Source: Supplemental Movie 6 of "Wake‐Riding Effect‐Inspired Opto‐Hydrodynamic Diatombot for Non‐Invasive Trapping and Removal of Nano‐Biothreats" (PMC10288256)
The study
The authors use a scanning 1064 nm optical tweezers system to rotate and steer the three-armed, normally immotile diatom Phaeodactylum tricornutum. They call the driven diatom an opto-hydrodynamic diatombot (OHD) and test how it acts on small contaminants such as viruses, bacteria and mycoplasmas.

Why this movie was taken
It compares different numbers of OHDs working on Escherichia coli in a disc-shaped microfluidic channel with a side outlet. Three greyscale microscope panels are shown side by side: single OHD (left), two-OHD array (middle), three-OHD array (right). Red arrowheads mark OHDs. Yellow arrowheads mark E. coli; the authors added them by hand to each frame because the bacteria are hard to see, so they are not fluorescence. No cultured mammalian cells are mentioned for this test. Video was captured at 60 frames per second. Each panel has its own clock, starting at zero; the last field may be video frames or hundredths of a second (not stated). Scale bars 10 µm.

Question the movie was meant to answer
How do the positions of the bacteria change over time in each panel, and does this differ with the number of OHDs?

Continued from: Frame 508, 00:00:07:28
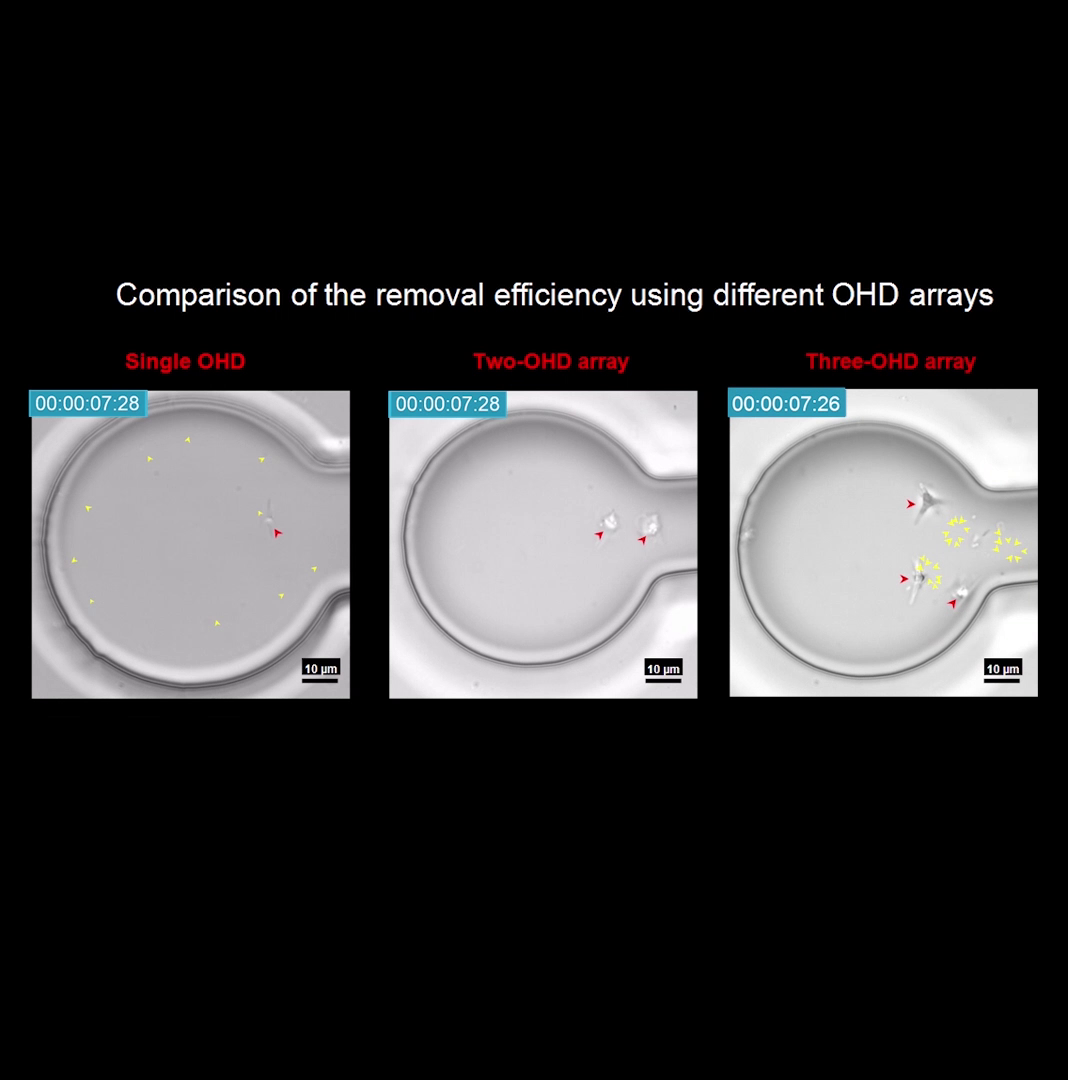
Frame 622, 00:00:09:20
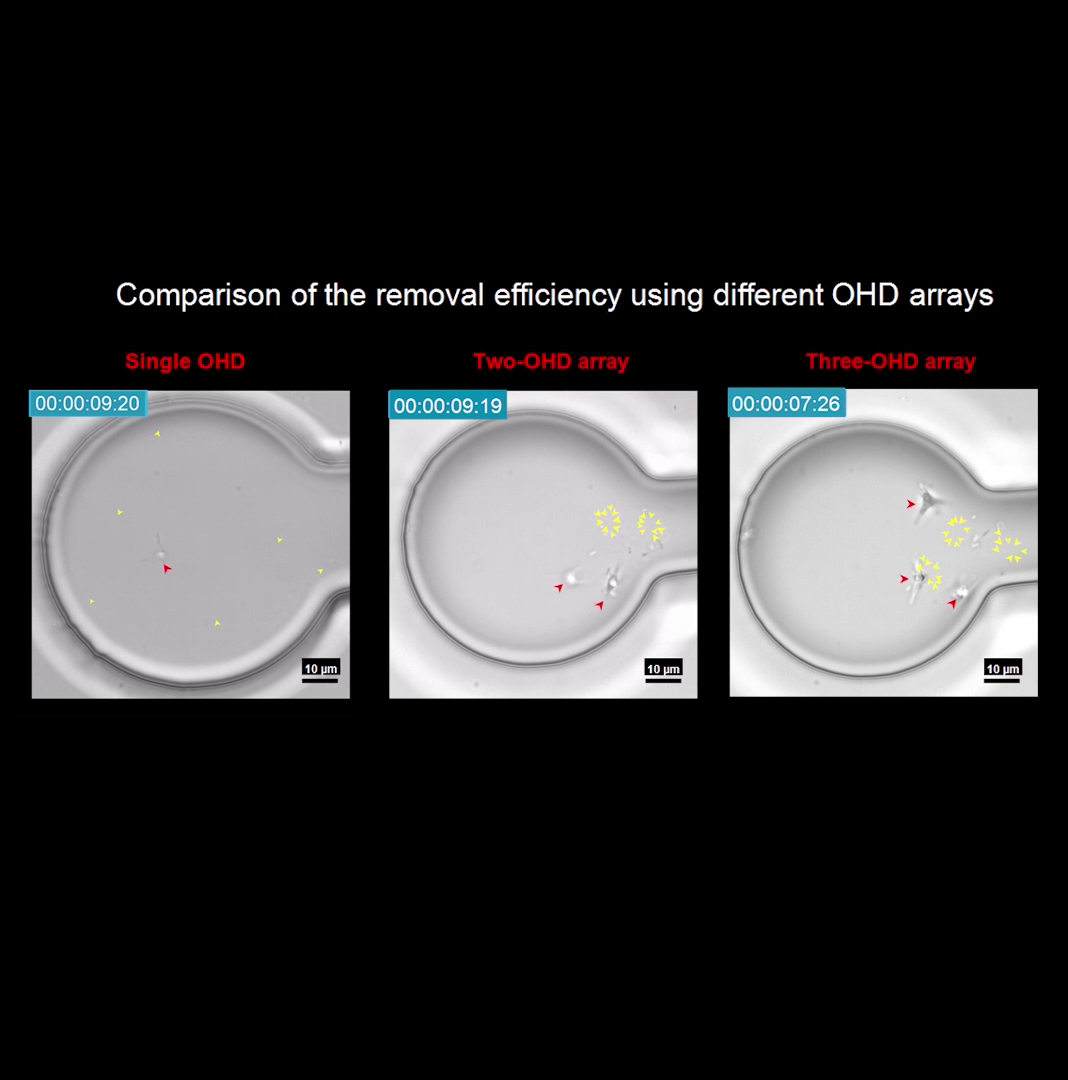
The pair now delivers and appears to release its captured *E. coli*. At about 7.5 s, some 20 marked bacteria, close to the starting 22, ring the two diatoms at the outlet mouth, and the cells hold there for nearly a second. The outlet-side diatom withdraws to the lower chamber first and its partner follows, leaving both groups behind. The rings stay rigid, but small rod-like bodies are now visible mainly between and below them, and they change position. They are probably freed bacteria dispersing once the rotors no longer hold them. Most lie just inside the outlet mouth, so this is release there, not passage out. The pair's clock stops at 09:19, against 07:26 for the trio, so three diatoms finish sooner than two, allowing for possible cuts.

The single diatom is still collecting. It makes more than ten circuits while its circle is moved through the upper chamber to the far wall and back, and marks fall from ten to six. One bacterium from near the upper lip travels beside it about 30 µm along the upper wall in about 0.7 s. By clock time that is some 45 µm/s, faster than the roughly 30 µm/s of a healthy swimming *E. coli* [PMC3917375], so the diatom's flow probably drags it. Far-wall bacteria move once the rotor arrives, so they had been out of range, not firmly adhered; two lower ones, which the rotor does not approach, stay put.

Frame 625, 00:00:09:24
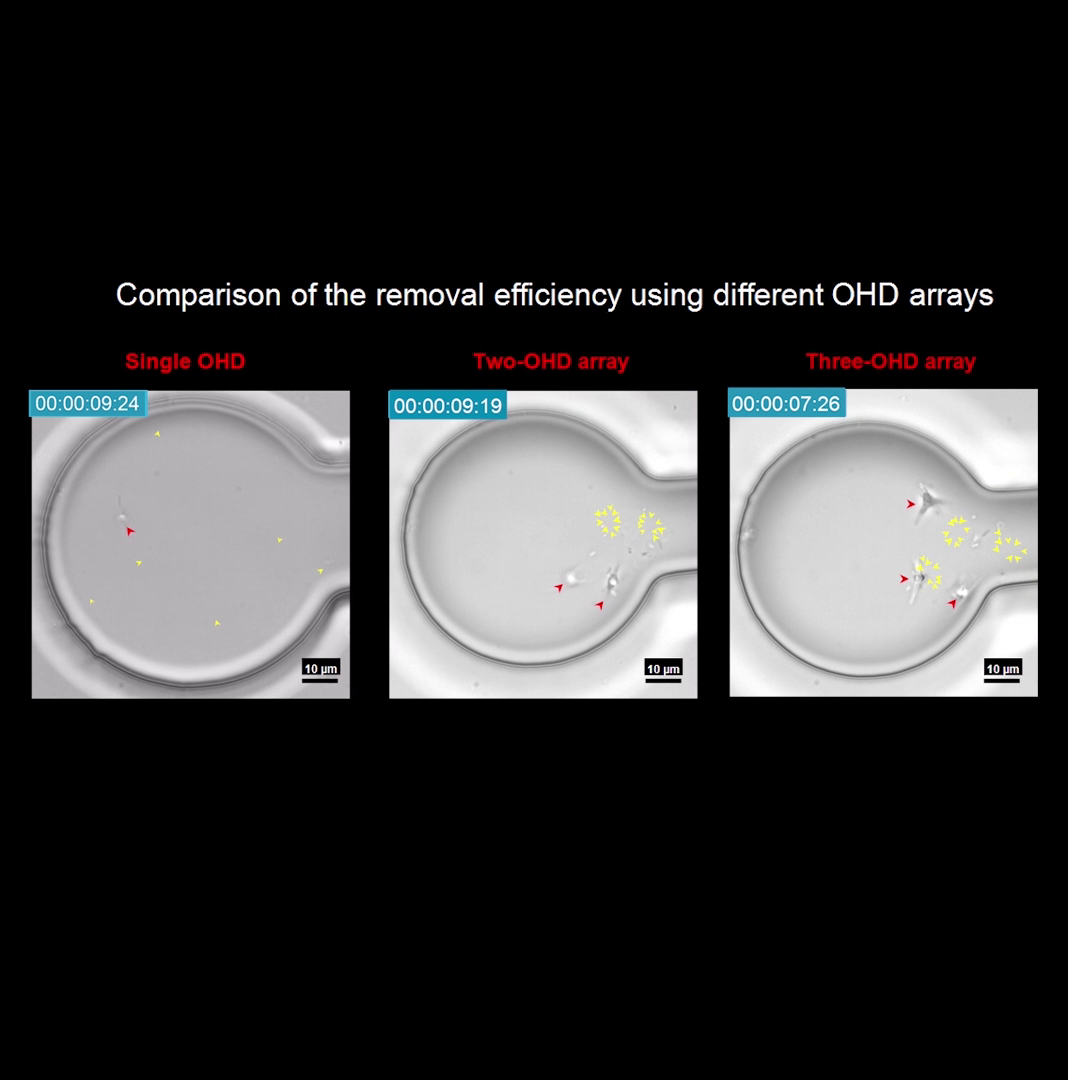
The single diatom is still hunting the bacteria left in its chamber, and its movement here is a fraction of one orbit: about 7 µm across the upper side of its circle, then about 10 µm down the far-wall side. During the first step a marked *E. coli* above the circle's centre is lost and another appears about 15 µm away, below the centre. That is the anticlockwise sense of the orbit, so the flow may have swept one bacterium about half-way round the circle, although a capture and a new arrival in focus would look the same. The mark had not been updated for about one circuit, so the displacement probably built up over some 0.2 s, at about 75 µm/s. That is well above swimming speed but below the diatom's own 250 µm/s, so drag by the rotor could account for it. The count stays at six, so nothing shows net removal, and the other five, beyond this circle, do not move.

Both array recordings have ended, so their stillness reveals nothing about dispersal.

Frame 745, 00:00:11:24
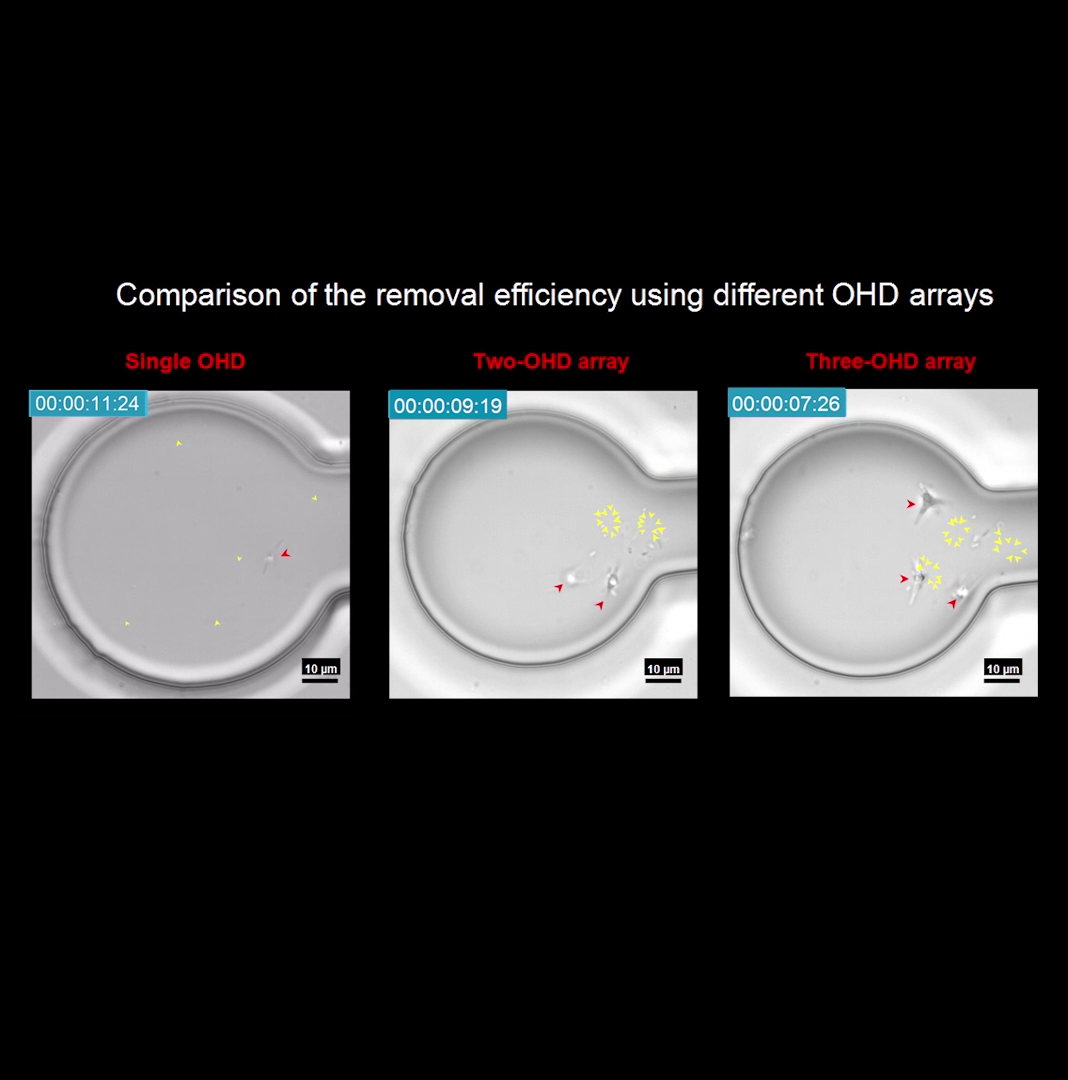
The single diatom now drives two *E. coli* near the outlet around its circle in the same anticlockwise sense as its own orbit. It makes about eleven circuits while its circle is moved some 40 µm, from the far side of the chamber to the outlet mouth. The nearest marked bacterium disappears early on, probably captured, leaving five. Once the circle settles by the outlet, the bacterium on its outlet side moves toward the upper lip, and one on its inner side moves inward and then down. Each mark advances about 3 to 6 µm at a time and about once per circuit. Each pass of the diatom could push a bacterium a little farther on, although the marks may simply be updated once per circuit. The arms keep a nearly steady tilt over a circuit, so the circulation comes from the orbiting cell as a whole, not from arms spinning on the spot.

Elsewhere, one lower bacterium near the far wall shifts about 8 µm toward the outlet side while the rotor is at least 30 µm away, again anticlockwise, as a slow chamber-wide circulation would do. The upper-wall bacterium also moves about 5 µm toward the outlet, against that sense, so swimming or diffusion still contributes. The arrays' recordings remain ended.

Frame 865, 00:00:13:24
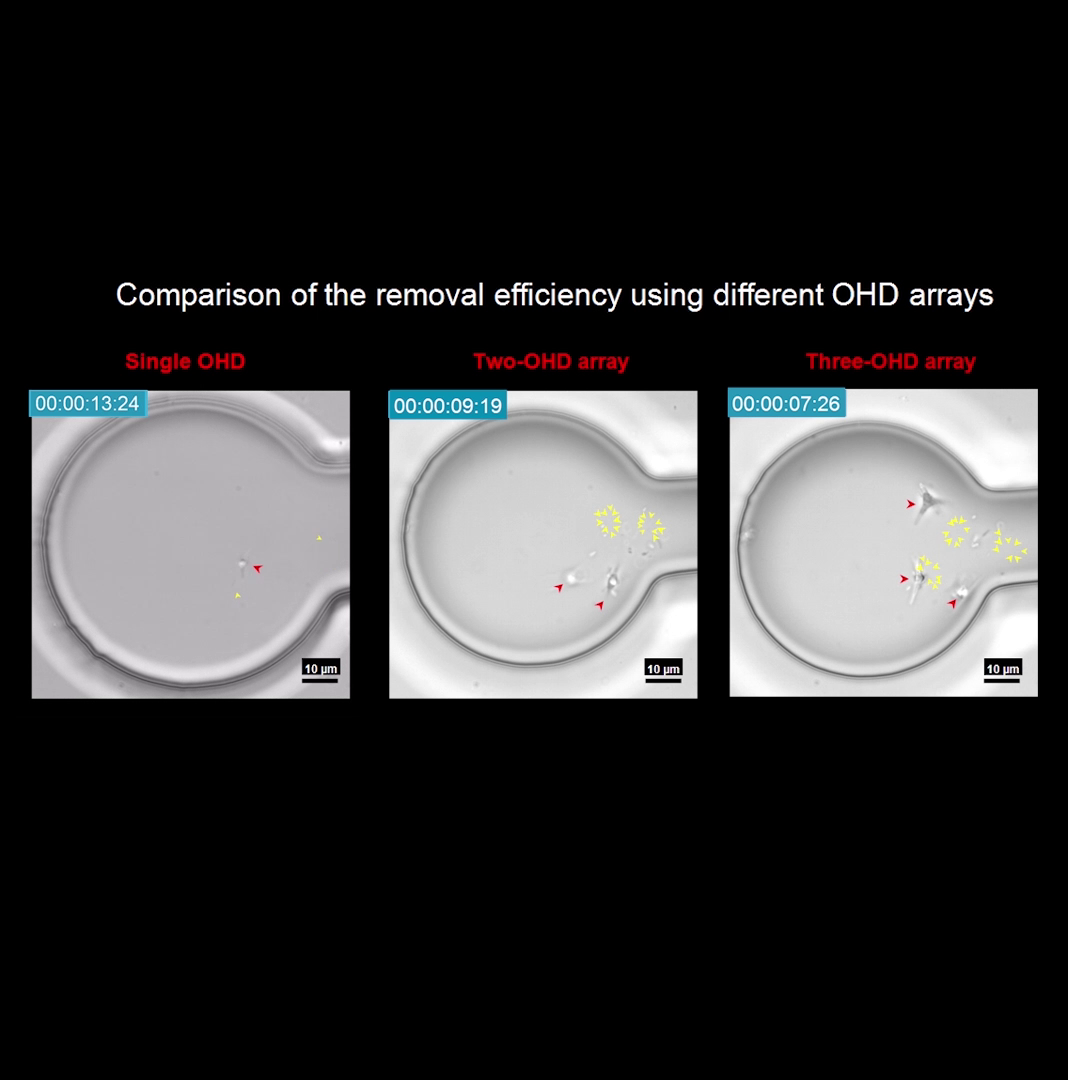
The orbiting single diatom now clears much of what remains, with marked *E. coli* falling from five to two. While it circles near the outlet, two bacteria keep moving round its orbit, anticlockwise as before. If the marks are followed by shortest steps, one goes from the outlet side over the top and down the inner side, about half a turn in some 0.7 s, while the diatom makes about four turns. The bacterium therefore lags far behind the rotor and advances roughly an eighth of a turn per pass, as expected for a particle dragged by a passing body. At about 50 µm/s by clock time it still outpaces normal swimming. Soon afterward a mark appears at the outlet mouth, possibly a bacterium flung outward, but identities are lost there.

The diatom's circle is then moved to the upper chamber, where the upper-wall bacterium shifts toward the outlet and loses its mark, consistent with capture on approach. On the return, the lower far-wall bacterium jumps about 9 µm toward the rotor and its mark disappears; another lower bacterium then moves about 8 µm toward the rotor.

The outlet bacterium drifts back inward, so reaching the mouth is not yet export. One diatom remains unfinished well after both arrays ended.

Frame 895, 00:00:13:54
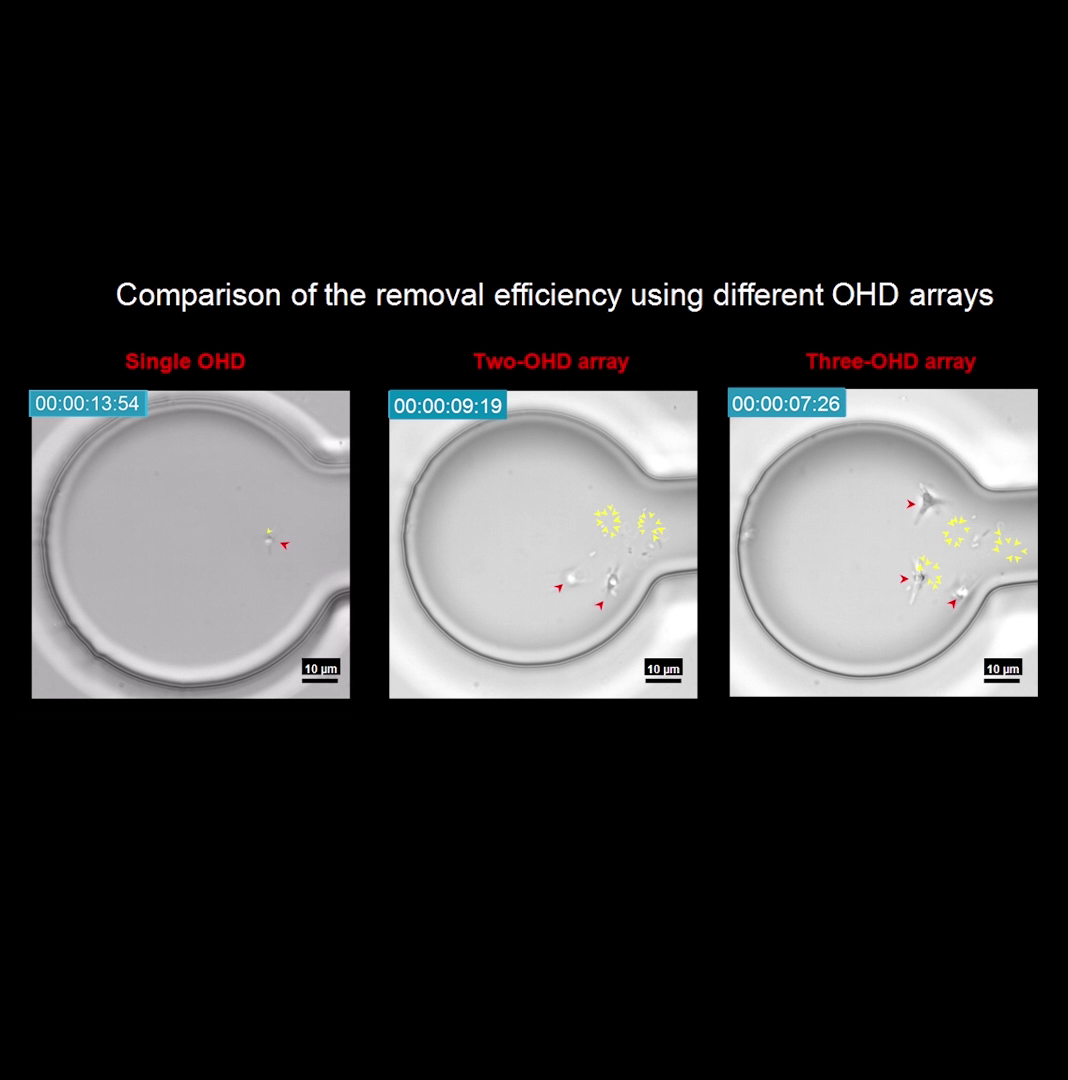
The single diatom is working on its last two bacteria by orbiting past one of them, which it pushes toward the outlet a step per circuit. It completes nearly three anticlockwise circuits. Each time it sweeps along the lower, outlet-ward leg close to the nearer *E. coli*, that bacterium advances, by roughly 4, 9 and 6 µm; while the diatom returns along the upper, inward leg, the bacterium stays where it was. This lopsided response is how a circling body can transport a particle even though viscous flow has no inertia: the bacterium is dragged strongly on the near leg and barely at all on the far one. Hand-placed marks updated once per circuit could exaggerate the stepping, but not its consistent direction.

One mark remains at the end, about 3 µm from the diatom and probably the same bacterium drawn into its near flow. The outlet bacterium, stationary until then, has lost its mark through capture, export or defocus; a swap of identities is also possible.

The arms show nearly the same tilt throughout, so the trap carries the cell round its circle without spinning it.

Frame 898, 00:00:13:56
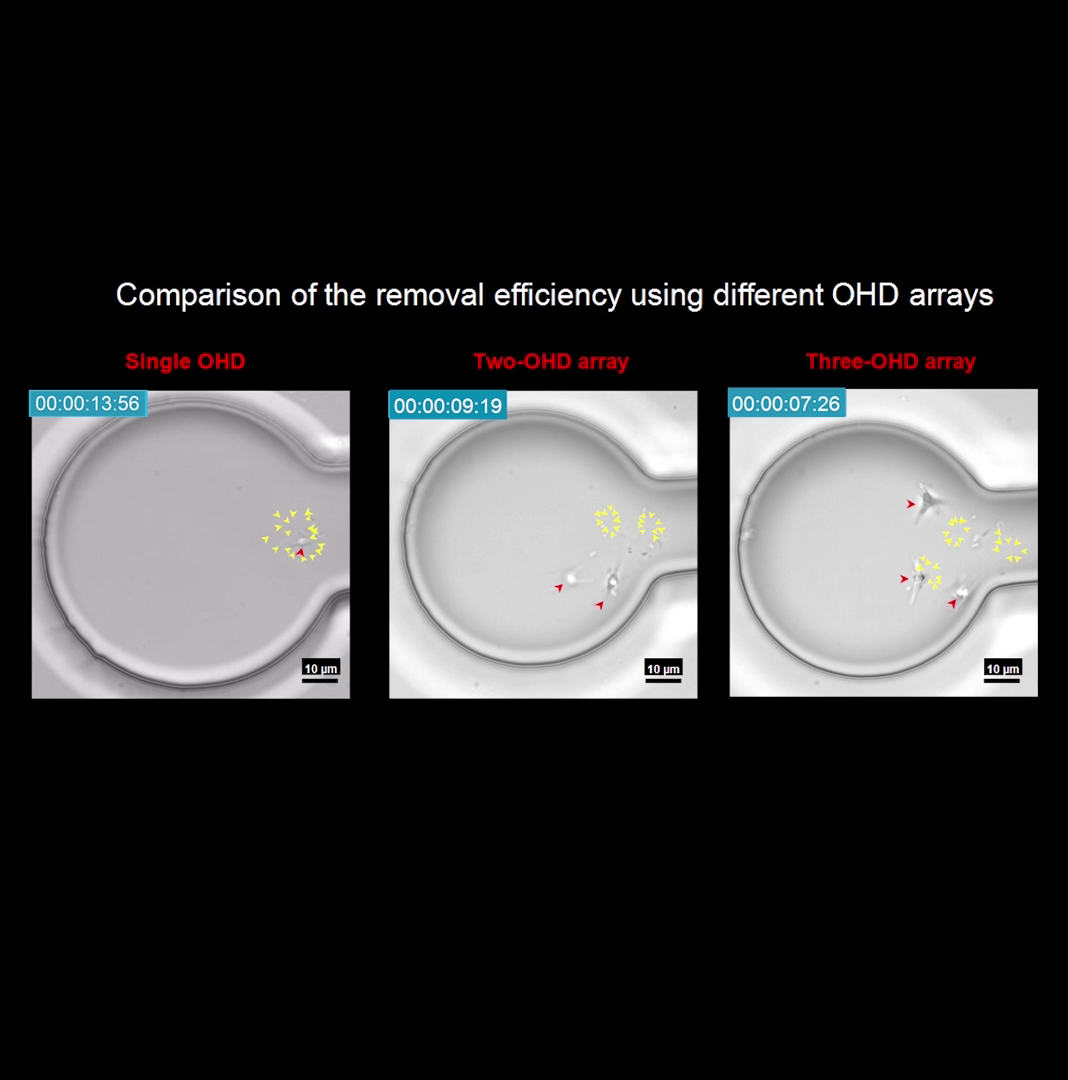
The single diatom now appears to hold its collected *E. coli* just inside the outlet, the stage the trio and pair reached earlier. Its orbit has ended about 9 µm nearer the outlet, and about 18 marked bacteria surround it across roughly 15 to 20 µm, close to the starting 20. Most missing bacteria were therefore probably captured by the orbiting cell or its trap and carried along, unmarked until now.

Bacteria could not have assembled this way in two clock frames, so the re-marking or a cut reveals an earlier accumulation; capture itself is unseen. The arms also swing from nearly upright to nearly flat. Given the probable cut this gives no spin rate, but it may mean the cell is held differently once it stops circling.

The diatom remains among the bacteria, so release is not shown. By clock, the last free marks vanish at about 6.3 s with three diatoms, 7.1 s with two and 13.9 s with one. A second diatom therefore halves the time, while a third adds little, without replicates.

